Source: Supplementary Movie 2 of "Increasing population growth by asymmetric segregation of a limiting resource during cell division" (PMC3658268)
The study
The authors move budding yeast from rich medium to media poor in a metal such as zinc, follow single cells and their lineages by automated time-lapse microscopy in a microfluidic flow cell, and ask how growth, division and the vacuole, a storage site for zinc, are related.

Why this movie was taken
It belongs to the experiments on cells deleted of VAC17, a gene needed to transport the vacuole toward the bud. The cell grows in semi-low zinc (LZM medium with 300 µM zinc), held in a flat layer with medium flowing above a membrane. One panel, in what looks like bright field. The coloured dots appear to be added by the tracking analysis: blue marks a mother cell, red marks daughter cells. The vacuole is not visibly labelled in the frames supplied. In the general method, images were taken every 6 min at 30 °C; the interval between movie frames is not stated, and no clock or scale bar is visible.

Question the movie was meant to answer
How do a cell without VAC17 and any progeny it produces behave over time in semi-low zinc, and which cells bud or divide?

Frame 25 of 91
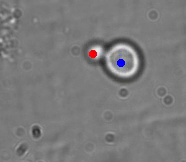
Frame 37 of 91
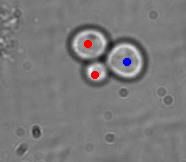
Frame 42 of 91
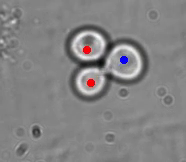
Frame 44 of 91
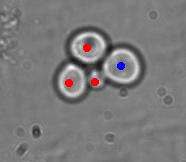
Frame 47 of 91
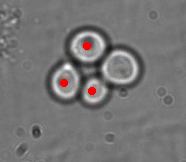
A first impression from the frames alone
One mother makes four buds; none of her daughters clearly makes one. Seen: the mother opens buds at about frames 23, 34, 43 and 51. No daughter shows a growing bud by frame 91. The first daughter is the strongest case: she stays unbudded from about frame 36, while her mother starts two more buds beside her in the same medium. Known: without Vac17 the vacuole stays mostly in the mother, and a daughter must rebuild one before Start. Inference: something retained by the mother, perhaps a vacuolar zinc store or a Start-competent vacuole, sustains her divisions. Ordinary daughter delay by Ace2 and Ash1 seems too brief, but this is one lineage without a control.

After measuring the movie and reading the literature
Mother divides, daughters don't: already the paper's point
In this one movie a yeast mother that cannot pass on her vacuole makes four daughters and none of the four makes a growing bud, exactly as the paper's own caption says, although one daughter carries a tiny knob that never grows and the mother herself completes no further bud after her fourth.

What could not be tested comes first. This movie shows one lineage with no vacuole, septin or Whi5 label, and no matched wild-type movie is listed. Cause cannot be read from these pixels.

In budding yeast the vacuole is carried into the bud by an adaptor that includes Vac17. Without it the mother keeps the organelle and each daughter must build her own. The first reader saw one such mother make four daughters, none clearly budding, and inferred that something she retains sustains her divisions.

The count holds: one mother, four full-size buds, and none of four daughters with a growing bud by frame 91. Buds emerge at frames 23, 33-34, 42-43 and 50-51 and pass 300 pixels within three to five frames. The first daughter reaches full size by about frame 38 and stays smooth while her mother starts two more buds.

Three measurements cut against the tidy version. One of four daughters, the second, shows a bright tip at frames 43-44 that stands apart as a knob by frame 56. It keeps a fixed distance to her (spread 0.21 pixels over 28 frames) and never grows beyond 37-53 pixels. A second non-growing knob appears at frames 61-63, belonging to the mother or the third daughter. And the mother completes no bud in the last 40 frames and turns granular. While she is dividing, only the first daughter, and briefly the second, gives a fair contrast.

The explanation is the paper's own. Its caption says this cell 'gives rise to four non dividing daughter cells' and its text points to small or absent vacuoles. Figure 5 supplies the missing controls at population level: wild type grows exponentially in this medium, vac17 linearly here but nearly normally in rich medium, and vacuole fraction is high in vac17 mothers and low in daughters. Both refutations the first reader proposed are thus answered there. The nearest independent paper opened, PMC4586482, shows vac17 daughters enlarge a new vacuole before budding, and arrest unbudded in G1 when biogenesis is blocked. Movie 1 is the authors' wild-type example in very low zinc.

What is left is small: one knob on one daughter. If it is a bud, that cell passed Start and stalled, unlike a plain G1 arrest. But the tip arises just as she leaves her mother and may be her birth end or an attached remnant; a close-up did not decide. The image in Supplementary Figure 4, which shows this movie, could not be displayed. The submitted finding is already in the source paper, and I score it low.

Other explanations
(1) Ordinary slow daughter G1 or size control in poor medium. For: daughters end at about 640-860 px against about 990 px for the mother. Against: wild type grows exponentially in this medium (Fig 5B); D1 stays unbudded more than 50 frames against a mother cycle of 8-11. As sole cause 0.1.
(2) Arrest of the whole cluster after about frame 52-63 (store exhausted, imaging stress, local conditions). For: the mother stops and turns granular, neither knob grows. Against: D1 is already static while the mother starts buds 3 and 4; D4 keeps enlarging (471 to 860 px, slope 8.5 px/frame). Contributor to the second half 0.4. The supplement's finite-store model has mothers stop once the store runs out.
(3) A daughter passes Start then stalls with a tiny bud (D2; D3 possible). For: rigid attachment to D2; D2's growth levels off near 670-700 px as the tip appears. Against: no septin, nuclear or Whi5 signal; tip arises on separation and may be the birth end or attached remnant; 2 of 4 daughters (D1, D4) have no knob. 0.4 that D2's knob is a real bud.

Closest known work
PMC3658268 (source, opened): same movie, same claim. Left over: the D2 knob, the second knob and this mother's stop are not mentioned in the passages read.
PMC4586482 (opened at passages), nearest independent paper: vac17 new daughters need a larger new vacuole before budding; vac17 pep12-60ts arrests in G1, 99% of sorted 1N cells unbudded. Same logic, vacuole biogenesis blocked genetically rather than by low zinc, no stalled tiny bud described in those passages.
PMC2756959 (abstract opening only, not opened): Ace2/Ash1 daughter delay, the ordinary rival.

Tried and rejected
Repeated or spliced frames: no zero frame differences. D2 knob as free debris: disfavoured, fixed distance to D2. Step correlation for parentage: uninformative, 0.90-0.97 for every pair through shared motion. Parent of second knob: mother and D3 fit equally. Birth end versus new bud for D2's tip: cell-centred close-up of frames 35-56 does not decide. Frames to minutes: images were taken every 6 min but the movie interval is unstated; at 6 min the mother's cycle would be 48-66 min, far below the paper's vac17 average of about 180 min, so frames may be subsampled (inference). Knobs in Movie 1: not resolvable under the number overlays. Supplementary Figure 4 image: not displayable.

